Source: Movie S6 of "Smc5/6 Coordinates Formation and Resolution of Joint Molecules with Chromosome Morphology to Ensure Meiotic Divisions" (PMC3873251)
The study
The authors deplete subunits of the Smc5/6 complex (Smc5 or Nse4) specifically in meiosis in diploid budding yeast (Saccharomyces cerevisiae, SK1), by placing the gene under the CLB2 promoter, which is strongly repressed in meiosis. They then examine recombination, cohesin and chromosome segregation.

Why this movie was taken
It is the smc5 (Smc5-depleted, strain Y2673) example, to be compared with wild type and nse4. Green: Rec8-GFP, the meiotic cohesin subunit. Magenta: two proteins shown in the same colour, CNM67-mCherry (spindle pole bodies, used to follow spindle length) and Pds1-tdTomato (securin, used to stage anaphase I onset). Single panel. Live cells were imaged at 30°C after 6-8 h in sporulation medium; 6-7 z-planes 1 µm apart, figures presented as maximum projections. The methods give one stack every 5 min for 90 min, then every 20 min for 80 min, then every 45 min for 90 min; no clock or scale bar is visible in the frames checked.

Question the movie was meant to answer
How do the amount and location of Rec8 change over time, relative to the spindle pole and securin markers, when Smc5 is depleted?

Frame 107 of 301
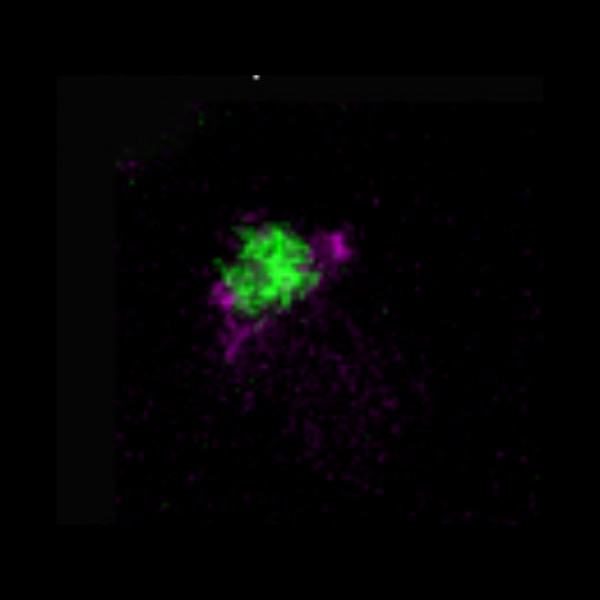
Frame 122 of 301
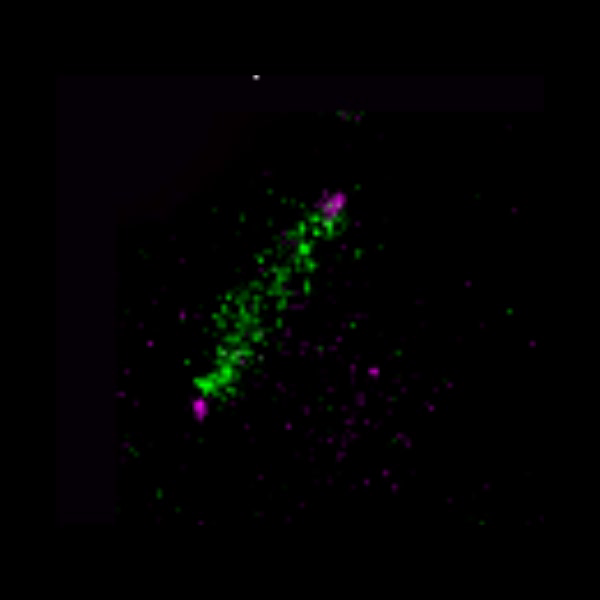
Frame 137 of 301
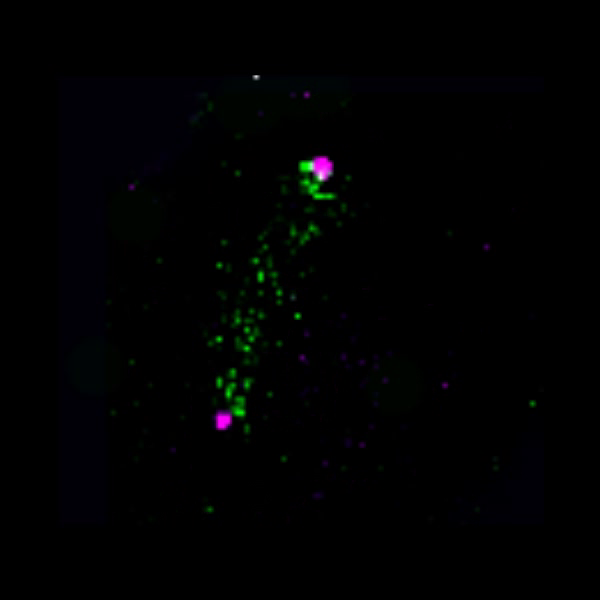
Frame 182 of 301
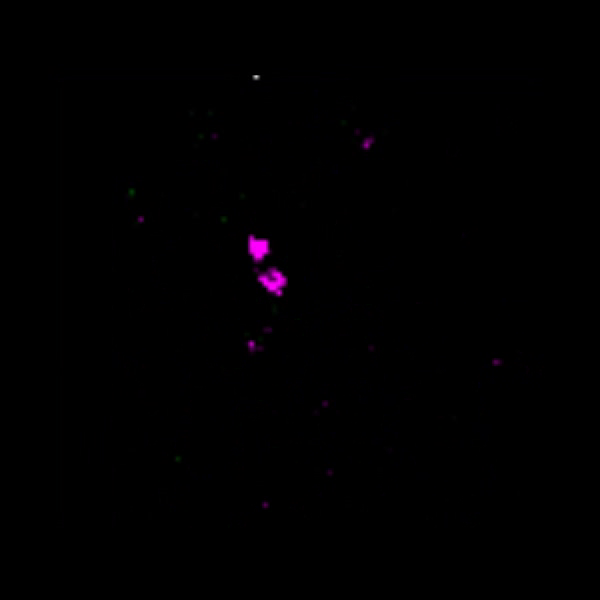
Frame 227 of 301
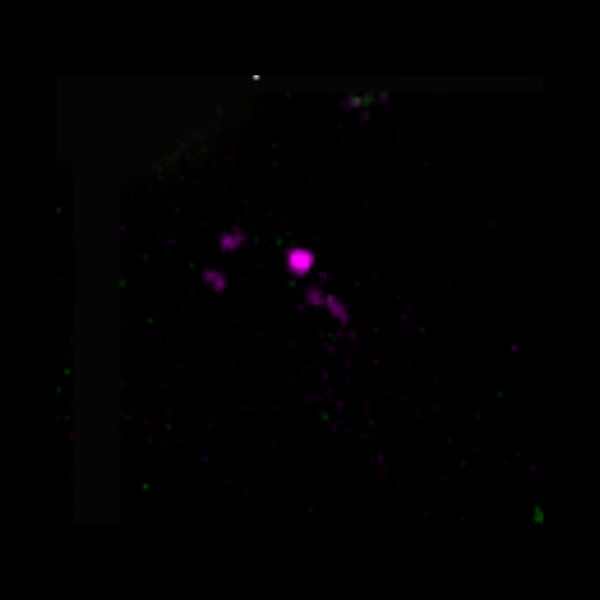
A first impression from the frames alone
Poles spring back together after a full anaphase I extension. Seen: the two CNM67 foci reach their greatest separation at frame 154 with only sparse Rec8 between them. At frame 169 they are about a third as far apart, and at 182 two bright foci lie almost side by side. Recoil starts after most midzone Rec8 has gone. Established: meiosis I poles normally stay apart until they duplicate, and unresolved joint molecules can tether chromatin in smc5/6 mutants. Inference: a link other than bulk arm cohesin stores or resists spindle force and pulls the poles in once the spindle disassembles. Tilt along the optical axis or image-to-image selection could contribute, and this is one cell.

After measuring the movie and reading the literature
Meiotic spindle poles draw back without Smc5
In the one Smc5-depleted yeast cell filmed with pole markers, the two poles of the first meiotic spindle move fully apart and then come back to about a third of that distance or less, which fits the authors' own report that still-joined DNA retracts when the spindle comes apart.

After meiosis I a yeast spindle comes apart, but the two pole bodies normally stay separate and each forms a meiosis II spindle. First, what could not be tested: this movie has no DNA, tubulin or depth information, and no spo11 smc5 pole movie exists here. The cause is therefore inferred.

In this Smc5-depleted cell (1 of 1) the poles reach 290 px at 10 min after anaphase onset, about 5 um, and are 86 px apart one image later. The two bright foci are then 40 px apart, but poles are duplicating and a dim third spot widens the set to 96 px. The fairest figure is the widest pair: 32-34% of maximum over three images. Figure 9B prints the same cell and timing. The observation stands in projection.

Wild-type poles also come inwards, to a widest pair of 64-76% (1 cell), and nse4 to 41-54% (1 cell). So part of the movement is ordinary, and the mutants exceed it. Histone movies are less clear than I first wrote. Two of two smc5 cells return to one DNA body as the spindle shortens, while wild type keeps two until meiosis II spindles are long. Yet the overall DNA extent shrinks alike: 63% and 59% in smc5, 65% in wild type. In one smc5 cell the DNA later spreads again into several bodies.

The best-supported explanation is that linked chromosomes retract when the spindle no longer holds them out. Tilt would need about 73 degrees across nearly the whole stack; it is unlikely but not excluded. The link is not seen. In smc5 most Rec8 signal is lost an image before recoil (240k to 33k, contrast-adjusted), but in nse4 it falls in the same interval as recoil, antibody finds Rec8 that live imaging misses, and cleaving Rec8 with TEV helps partly. Inactivating Spo11 restores anaphase I separation in fixed cells, so joint molecules are the likeliest main link, with cohesin contributing.

This is the source paper's conclusion. It reports that DNA bodies retracted into a single mass as soon as spindles disassembled, none of 30 cells per mutant stably separating DNA, and blames unresolved joint molecules. The companion paper says anaphase spindles ultimately collapse when chromatin cannot separate. Left over is a pole-distance measurement in one cell per genotype. The event is real but already reported and explained, so I score it low.

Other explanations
1. Tilt along the optical axis (about 5-8%). Needs about 73 degrees and 4.9 um depth, nearly the full 6-7 plane stack. Against: the foci stay clustered for four more images and nse4 draws in at the same stage. Raw z not available, so not excluded.
2. Ordinary inward movement at meiosis I exit in a closed nucleus (contributes; about 12% as sole cause). For: wild-type widest pair falls to 64-76% and wild-type H2B extent to 65%, close to the mutants' 59-63%. Against: smc5 poles fall to 32-34% by the same widest-pair measure, and smc5 DNA bodies merge before meiosis II spindles elongate. One cell per marker set and genotype (two smc5 in H2B).
3. Residual cohesin as main link (about 20-25%). For: Rec8 arm retention in a minority of smc5 nuclei, partial TEV rescue, Rec8 between the poles at 0:15, and nse4 recoil during Rec8 loss. Against: spo11 rescue; most smc5 Rec8 signal gone at full extension.
4. Splice or mistaken foci (under 3%). Against: regular 15-frame holds and the same sequence with timestamps in Figure 9B. Foci identity at 0:20-0:25 is uncertain, which is why widest pairs are given. Drift cannot change a within-image distance.
5. Primary spindle defect (low). Authors report near-normal pole separation kinetics; no tubulin in this cell, so not tested here.

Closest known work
Nearest: PMC3873251 (source, opened): same cell in Figure 9B and the same event in DNA/tubulin; pole distance is not plotted in what I viewed.
PMC3873250 (companion, opened): in smc6-56, "Unable to separate the chromatin, anaphase I and II spindles ultimately collapse", spo11-dependent; same idea from tubulin staining, no pole track in the passages read.
PMC3820751 (opened): smc6-56 DNA block, spo11-dependent, authors judge cohesin not the cause; no recoil in the passages read.
PMC3120815 (opened): smc6-9 unremoved junctions; no recoil in the passages read.
PMC6823294 (opened): srs2, pole cycle continues without nuclear division, fixed cells.
What is left as new: only the measured pole distances, one cell per genotype.

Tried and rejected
First H2B segmentation counted the movie border and was redone with a panel mask. A comparison of 14-30% with 54-63% was dropped because it mixed two-focus distances with pair midpoints; widest pairs are used instead. H2B extent was tried as a separate measure of recoil and failed to separate smc5 from wild type. Prophase peaks (Pds1 texture) were not used; the fixed white dot at (77, 256) was excluded. "Recoil after most Rec8 has gone" as a general statement was dropped, since nse4 does not show it. Literature searches: checks.

